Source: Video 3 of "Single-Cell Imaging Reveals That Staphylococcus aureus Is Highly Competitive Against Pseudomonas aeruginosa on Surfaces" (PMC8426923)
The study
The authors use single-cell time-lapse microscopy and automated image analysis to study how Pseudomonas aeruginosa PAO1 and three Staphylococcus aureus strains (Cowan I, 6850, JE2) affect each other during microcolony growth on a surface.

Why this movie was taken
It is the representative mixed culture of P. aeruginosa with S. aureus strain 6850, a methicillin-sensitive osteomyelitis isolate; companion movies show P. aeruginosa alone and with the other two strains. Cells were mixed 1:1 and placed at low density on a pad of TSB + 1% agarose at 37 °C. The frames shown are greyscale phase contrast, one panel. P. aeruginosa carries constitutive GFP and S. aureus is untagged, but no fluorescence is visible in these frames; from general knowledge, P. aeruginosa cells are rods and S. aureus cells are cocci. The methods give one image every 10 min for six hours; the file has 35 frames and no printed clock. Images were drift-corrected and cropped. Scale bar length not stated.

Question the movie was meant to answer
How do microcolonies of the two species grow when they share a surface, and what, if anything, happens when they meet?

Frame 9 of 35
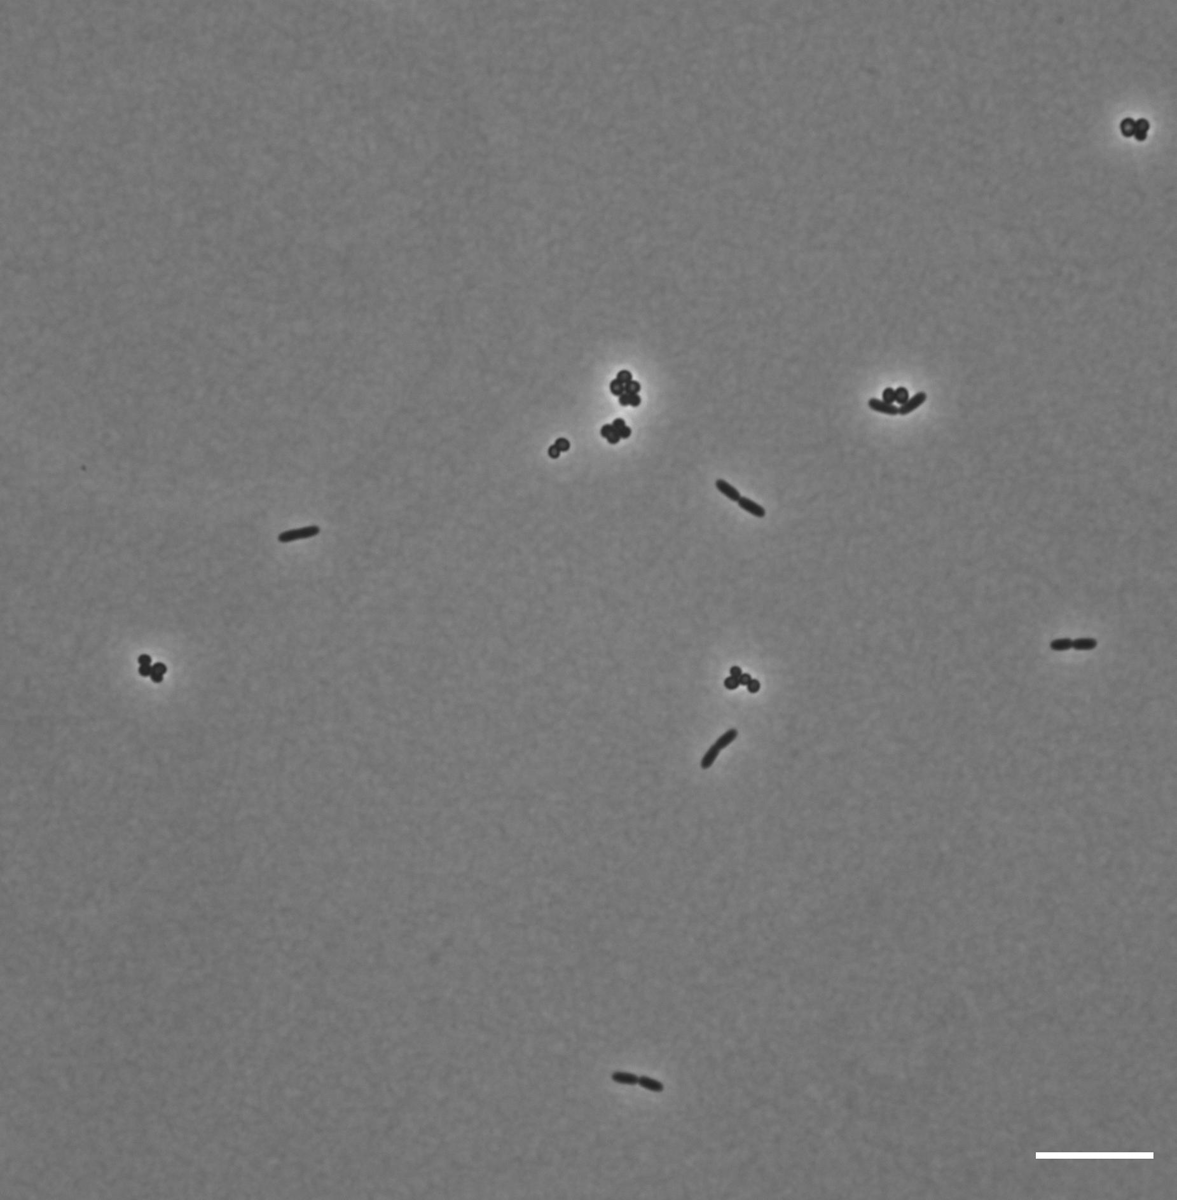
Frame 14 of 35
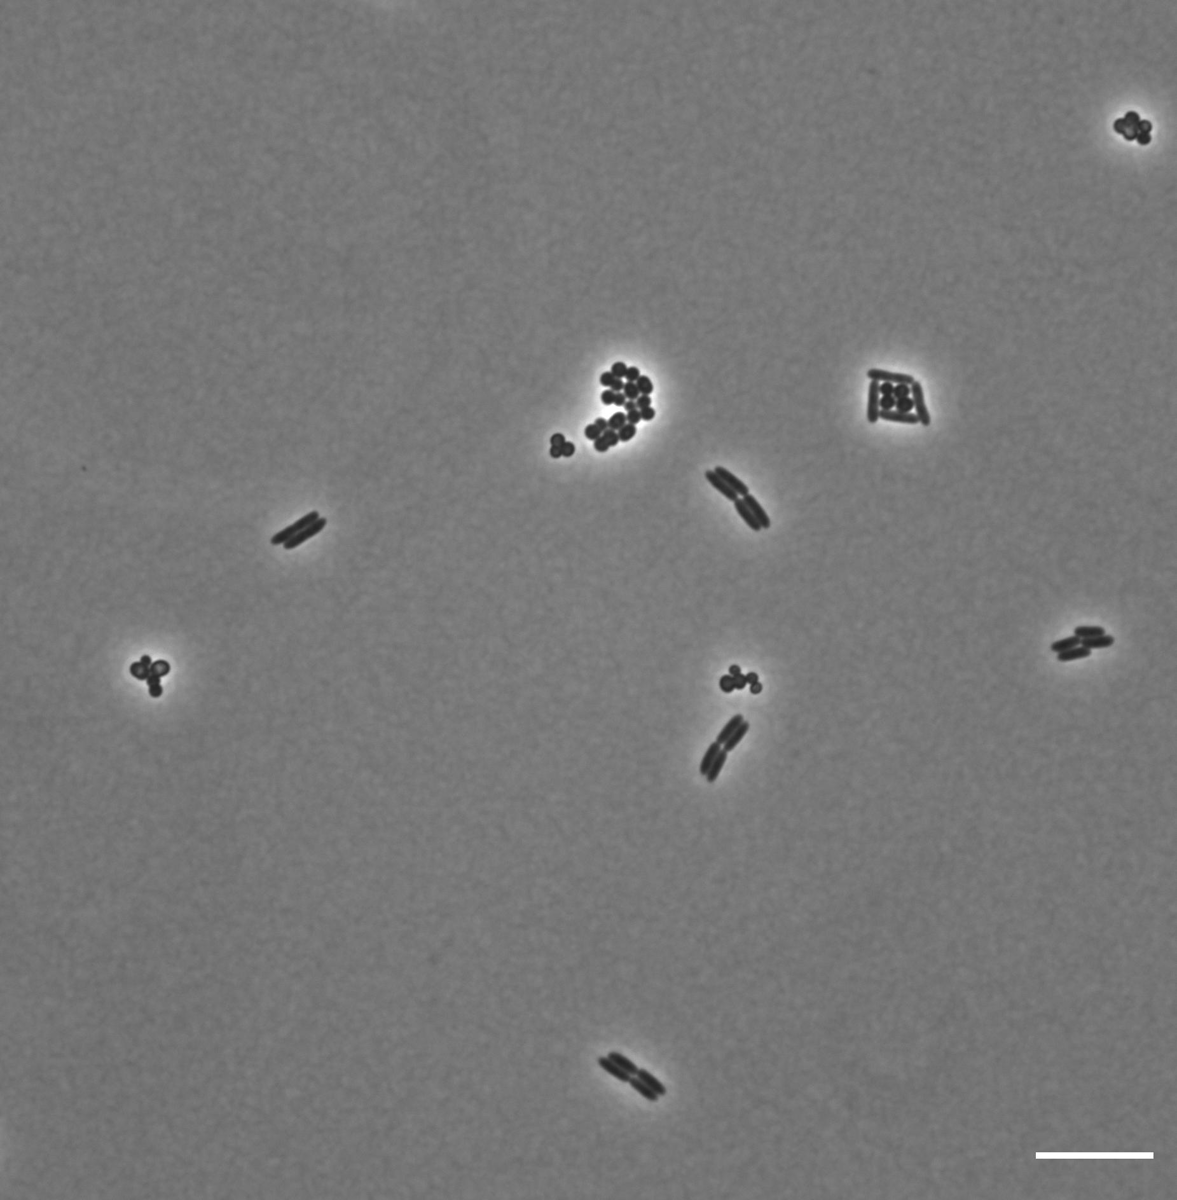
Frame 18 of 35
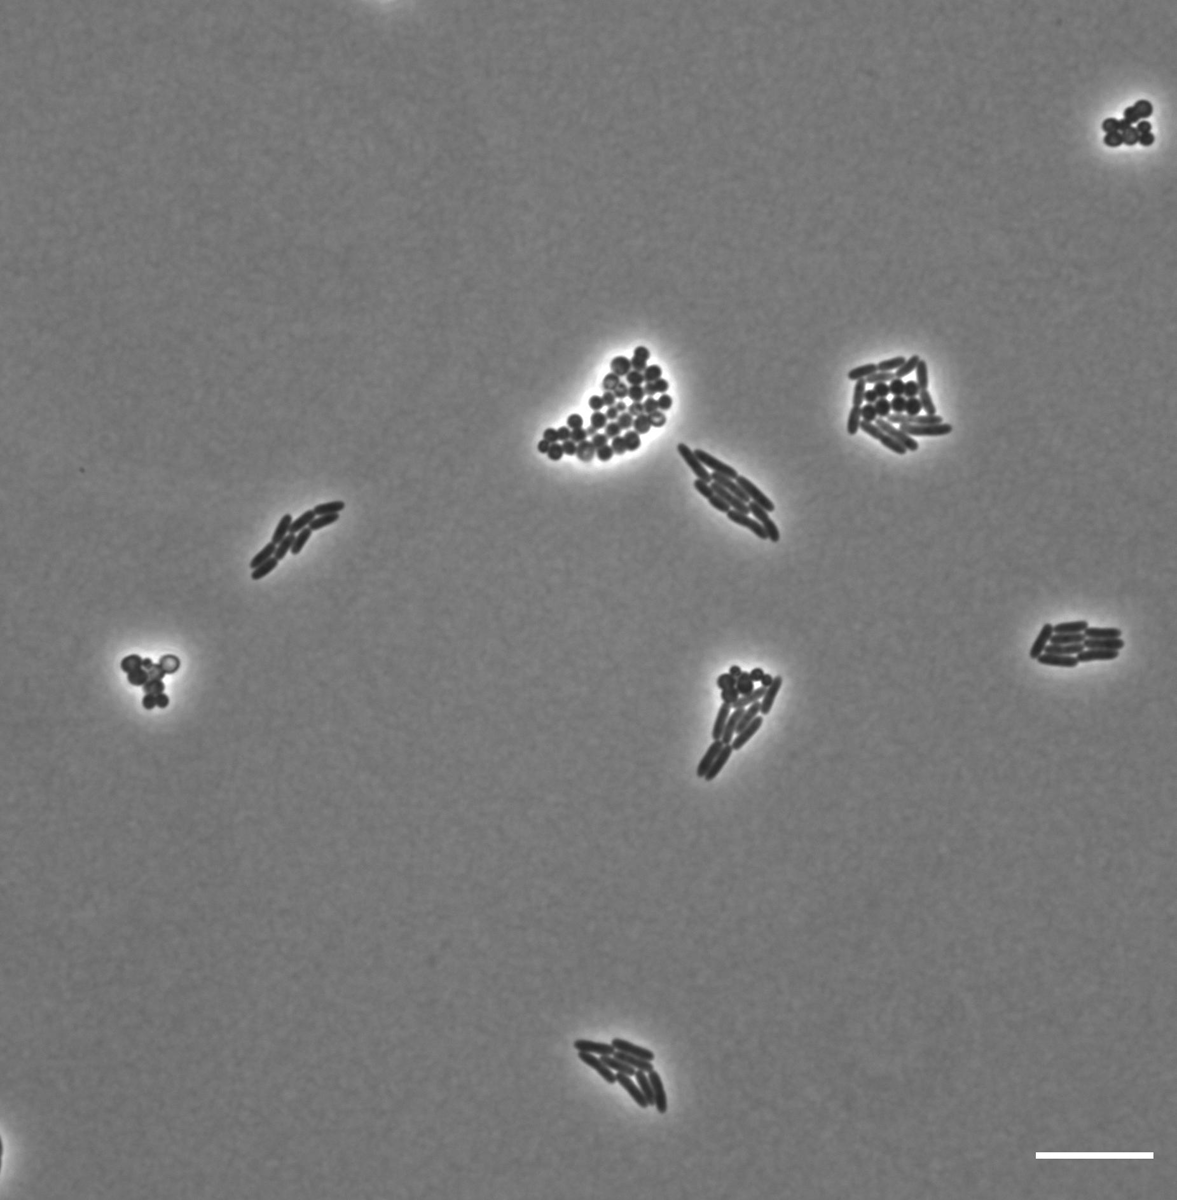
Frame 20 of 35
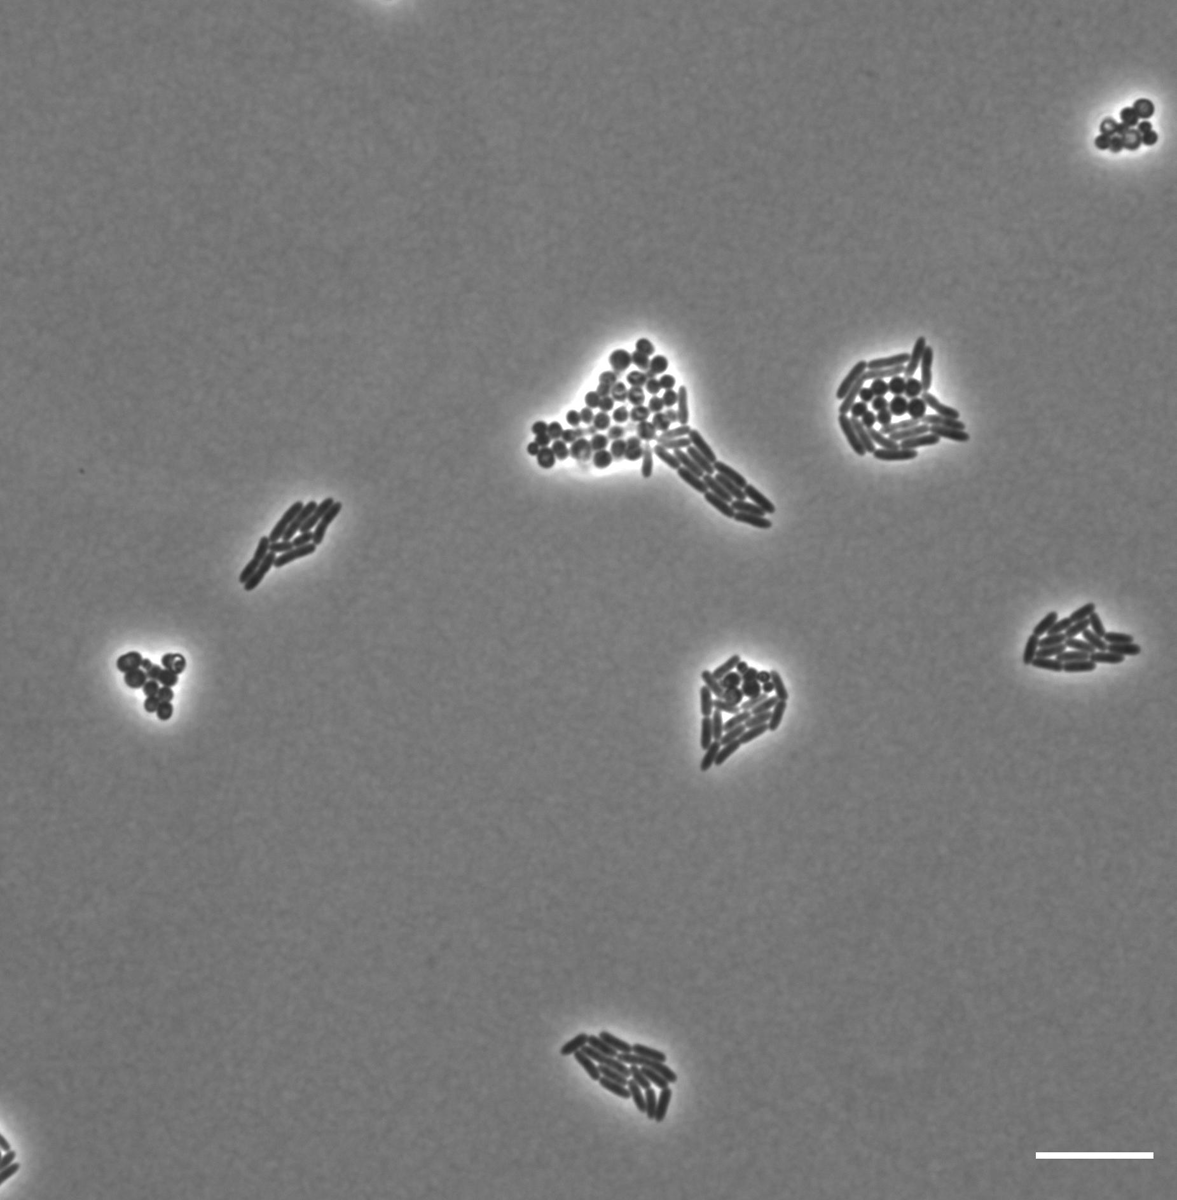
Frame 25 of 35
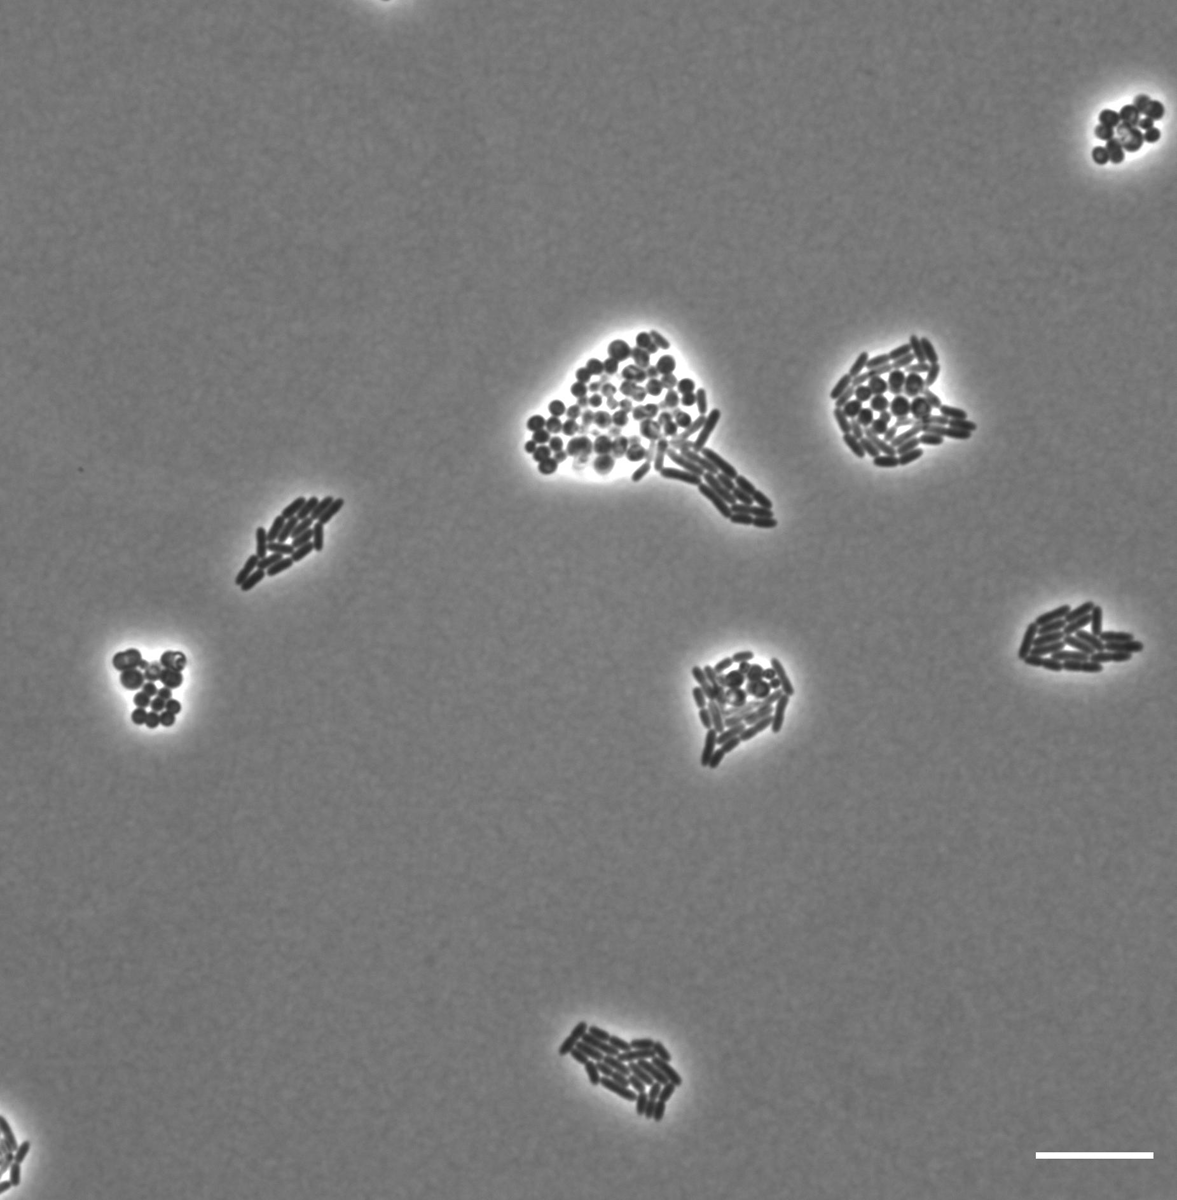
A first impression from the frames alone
The rear of a rod colony does not recoil, and may be drawn forward, when its front meets S. aureus. Frames: as the front touches and spreads on the cocci between about frames 18 and 20, the colony is still growing fast, but its far end stays put or seems to shift slightly, by a fraction of a cell length, toward the cocci. The second colony's rear also seems to shift toward its clump at about frame 20, while isolated coccal groups show no matching shift. Inference: a colony that elongates against an obstacle should extend backwards; an absent or negative rear displacement suggests net traction toward the cocci from capillarity, adhesion or pili. The shift was judged by eye and is small.

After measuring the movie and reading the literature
Rod colonies draw in on meeting cocci
In five of five Pseudomonas colonies measured as they met Staphylococcus clusters, the far end moved 0.6 to 1.4 micrometres toward the cluster instead of being pushed away; why it moved is untested.

A growing rod colony blocked in front should lengthen backwards. The first reader judged by eye that two P. aeruginosa colonies in the 6850 movie did not. Tracking confirms this: in 2 of 2 the rear retreated, by about 1 µm rather than a trace.

The cause comes second to what could not be tested: there is no pilus mutant, inert obstacle, height or force measurement, or simulation. Traction is not shown.

Colony A's rear moved outward by 2.3 µm, paused, then lost 1.29 µm at the tip and 0.94 µm averaged along the edge over frames 18-20, as its front touched the large cluster. Colony B touched its clump at about 15-16, moved slightly outward at the rear over 17-19, and lost 0.88 µm only over 19-21, as its cells fanned sideways. Turning the axis by 30 degrees takes A's edge value and B's values down to the level of the control. Drift is at most 0.1 µm.

As control, 0 of 256 ends from 18 isolated colonies larger than 6 µm2 lost more than 0.5 µm in two frames of fast growth; among smaller ones 1 of 164 did, by 0.58 µm, on folding. These are repeated measures, and the contact intervals were picked after viewing.

In the other mixed movies 3 of 3 measured colonies retreated at the tip, making 5 of 5, but less cleanly: one has an edge average close to the control, two are only 6-7 µm2 and also moved inward before contact, and two rebound. Of two contacts between P. aeruginosa colonies in monoculture, none retreated, though one was nearly still after correction for the shift of its neighbours.

All isolated colonies in this movie almost stop growing after frame 20, so stillness at 20-22 means nothing; the earlier losses are not explained by it.

My best guess is rearrangement of blocked rods from columns to fans (0.4), ahead of a passive pull from the film or gap round the cocci (0.35) and pili or adhesion (0.2). The pale, tangential rods at contact fit a pull but could be halo. The cocci show no measured counter-movement.

The source paper reports growth around S. aureus and centre-of-mass directionality, not colony ends. The nearest opened paper, PMC6910820, shows pilus-driven single cells moving to and around S. aureus. What is left as new is the inward move of a packed colony's rear: a sound but small observation with an open cause.

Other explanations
1) Passive inward pull from the water film or lifted pad gap round the thicker cocci, about 0.35. FOR: A retreats in step with contact; contact rods turn tangential and look pale in the halo (5th percentile 73-86 near contact, which includes cocci, against 51-53 at the rear); cells lie between coverslip and agarose. AGAINST: halo alone can make rods pale; B lags contact by 4 frames; the cocci show no matching pull - the large cluster keeps expanding and the clump's far edge moves <0.3 µm; no force measured.
2) Type IV pili or adhesion to cocci, about 0.2. FOR: pilus-driven movement to and around S. aureus is published; S2 right and S4 mid move inward before visible contact. AGAINST: colonies stay packed, no single cells seen leaving; 10-min frames cannot show twitching.
3) Drift: at most 0.1 µm along the S3 axes; rejected.
4) Growth stall: starts after frame 20, later than A's retreat, and cannot give a negative shift; rejected for A. B's 20->21 step falls in the stall, its 19->20 step (-0.67) does not.
5) Segmentation: rear brightness is steady and the retreat is visible by eye; under 0.05.

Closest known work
Nearest: PMC6910820 (opened, passages). P. aeruginosa under an agarose pad leaves rafts, moves toward, surrounds and invades S. aureus using type IV pili. Same species pair, geometry and direction. Left as new: the rear of a packed colony moving in, without cells leaving.
PMC11389416 (opened, passages): pili needed for invasion; pilus-less cells grow against and around S. aureus. No rear displacement in passages read.
PMC5856753 (opened, passages): adhesion and elongation tension rearrange daughters and shape single-species microcolonies between glass and agarose, P. aeruginosa included. Same mechanics as my best guess; no second species or obstacle in passages read.
PMC10896506 (opened, passages): PilJ chemoreceptor; resters and movers.
PMC4208374 and PMC10802355: not opened, abstract openings only.

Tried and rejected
Background-texture registration: texture may be camera-fixed after drift correction. Areas and ends in a check clipped B and split open masks; replaced by tracked closed masks. S2-right and S4 windows of a check lost or mixed objects; re-windowed in a check. The edge-mean null of a check (214 ends) missed S4 through swapped coordinates and excluded small colonies, so its edge-mean minimum (-0.28 on axis, -0.31 turned) is for three movies only; the tip null was redone by size (S4 missed again) and for S4. S4 drift failed in a check, redone in 39. The large cluster's north edge was clipped and is void. My earlier claims that contact sets off the retreat in general, and that passive pull is the best cause, are withdrawn: B lags contact, and two small colonies moved inward before it.

